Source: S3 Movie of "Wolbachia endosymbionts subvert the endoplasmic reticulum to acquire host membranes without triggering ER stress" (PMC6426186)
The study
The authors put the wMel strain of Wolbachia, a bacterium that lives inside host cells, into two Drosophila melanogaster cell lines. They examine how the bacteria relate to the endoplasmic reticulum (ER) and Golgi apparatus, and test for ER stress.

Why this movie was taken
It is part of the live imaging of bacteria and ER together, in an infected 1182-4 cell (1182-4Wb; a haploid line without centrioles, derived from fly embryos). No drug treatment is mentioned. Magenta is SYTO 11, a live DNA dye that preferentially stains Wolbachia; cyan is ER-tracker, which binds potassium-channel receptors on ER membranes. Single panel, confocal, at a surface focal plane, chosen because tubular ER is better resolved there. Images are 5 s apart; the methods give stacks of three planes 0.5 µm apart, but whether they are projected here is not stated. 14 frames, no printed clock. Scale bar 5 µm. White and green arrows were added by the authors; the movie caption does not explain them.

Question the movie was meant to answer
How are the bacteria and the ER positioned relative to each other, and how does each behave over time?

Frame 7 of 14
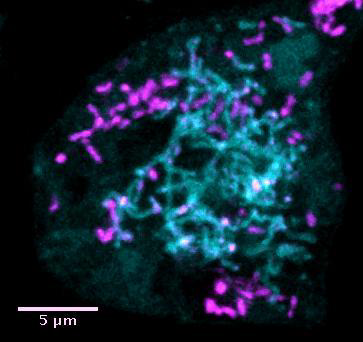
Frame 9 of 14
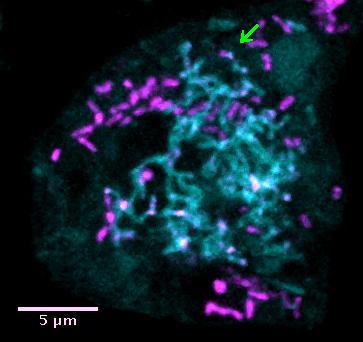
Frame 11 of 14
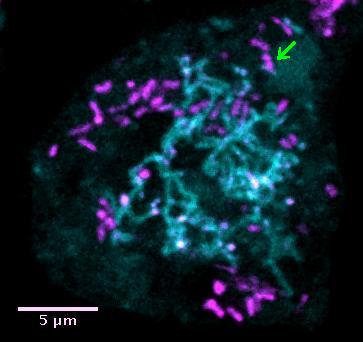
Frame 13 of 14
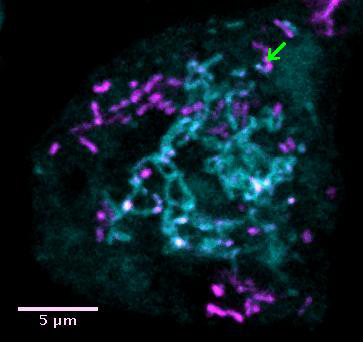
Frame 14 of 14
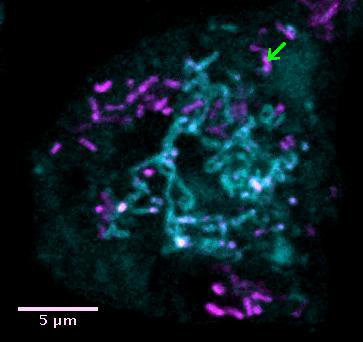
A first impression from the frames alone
An ER curl becomes a small loop beside and apparently around a single Wolbachia. Frames: a rod first has a short ER piece at its side. From about frame 11 the ER curls beside it, and in frames 12-13 a loop borders or partly encloses it. By frame 14 the loop is clearer and the rod lies at its side. Inference: this could be stages of ER wrapping and unwrapping, membrane acquisition, or the start of ER-derived autophagy. A tubule crossing above or below the rod would look similar. The authors' arrows do not mark it.

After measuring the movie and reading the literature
A bacterium docks beside an existing ER loop
In one cell, one Wolbachia rod comes to rest beside a small loop and side branch of the host's endoplasmic reticulum (ER) that were largely there before it arrived; the loop is empty and the ER never visibly covers more than about half of the rod's outline.

What could not be tested comes first: there is no depth information, no autophagy or vacuole-membrane marker, and no second time-lapse with an ER dye. Everything below is one rod in one cell.

The question is whether host ER curls around a single Wolbachia in frames 9-14, as a step toward wrapping it.

A small ER curl and a rod are indeed side by side, and by frame 14 the curl is a ring about 0.6 µm across. The order of events differs from the first reading. The curl and an oblique side branch already exist in frames 6-9, and a ring is detected in frame 10. The rod most likely moves about 1 µm per frame between frames 7 and 9, then stops against the ER. Its identity before frame 9 is inferred, since another doublet touched the same place at frame 8. So the bacterium seems to arrive at the curl.

The loop does not enclose the rod. Its centre has no rod-like DNA signal in frame 14. In frames 12-13 the rod's lower end does sit in the mouth of an ER fork, and the gap between the arms narrows from 13 to 9 pixels between frames 10 and 13. This is the best evidence for partial wrapping. But the gap reopens to 12 pixels in frame 14. ER lies near at most 58% of the outline, and random placement beside ER does as well in 8-43% of trials, depending on threshold. Ring detections elsewhere are not concentrated near rods: 19 of 79 have one close by, against 33% of ER pixels. The rod dims strongly, but so do 2 of 5 other tracked rods, so this does not settle its depth.

The simplest account, at about 70%, is a moving bacterium resting in an existing ER fork, with ordinary tubule movement. Overlap in depth is the main rival, at about 18%. Partial wrapping remains possible at about 8%; autophagy has no support. Whether the ER holds the rod, or the rod moves the ER, is untested.

The source paper already describes Wolbachia apposed to ER with coupled movement and some surrounded by ER-positive membrane; its Fig 3A shows this cell only to 35 s, frame 8. Complete ER wrapping of wMel is shown by tomography in mosquito cells (PMC10865983), and ER encircling linked to autophagy in other flies (PMC9040723). What remains new is one unmarked example of a reported contact class, so interest is low.

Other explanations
1. Overlap in depth only (tubule above or below the rod, or an unstated projection of three 0.5 µm planes): about 18%. For: depth not recorded. Against: rod and fork stay together for 5 of 5 frames. The rod's dimming is not evidence either way.
2. Partial wrapping or early ER membrane acquisition: about 8%. For: ER on both sides of the lower end in frames 12-13, narrowing in frames 10-13, and 9% of Wolbachia in this line scored as inside or surrounded by ER-tracker membrane in the paper. Against: upper half bare, fork reopens in frame 14, ring empty.
3. ER-derived autophagy: about 1%. No marker, no closure.
4. The cyan structure is partly mitochondrial: about 3%. For: SYTO and ER signals correlate within ER pixels (0.41-0.49). Against: branched network stained with an ER dye; display mixing could give the same. Not tested further.

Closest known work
Nearest: PMC6426186 (opened, source): same cell and same class of event; this rod is not marked or discussed. Left as new: only one further unmarked example, with frame-by-frame order.
PMC10865983 (passages read): Aag2 mosquito cells; about 50% of wMel and wAlbB in close ER contact, 25% of those surrounded; tomogram of wMel wrapped by ER, sometimes several times; same two live dyes. Differs: mosquito cells, full wrapping by electron microscopy; no wrapping sequence in time in the passages read.
PMC9040723 (passages read): ER encircling Wolbachia in embryos of neotropical Drosophila, proposed as autophagy scaffold. Differs: another strain and host; no such tight association seen in D. melanogaster embryos.
PMC12077215 (search result only): ER tubules in division of Salmonella vacuoles.
PMC8355327, PMC11494354 (search results only): ER tubule networks rearrange rapidly and continually without bacteria.

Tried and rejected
Drift, repeated frames and saturation as causes: rejected. Hole counting by threshold missed the frame-14 ring and was discarded; the ring template found it. Automatic arm-tip tracking jumped between objects and was replaced by ridge peaks. My first reading that the rod dims more than the frame because it tilts was weakened by controls: 2 of 5 other rods dim as much. The share of random placements was also wider than first found, 8-43%. Enrichment of rings near rods: not found.

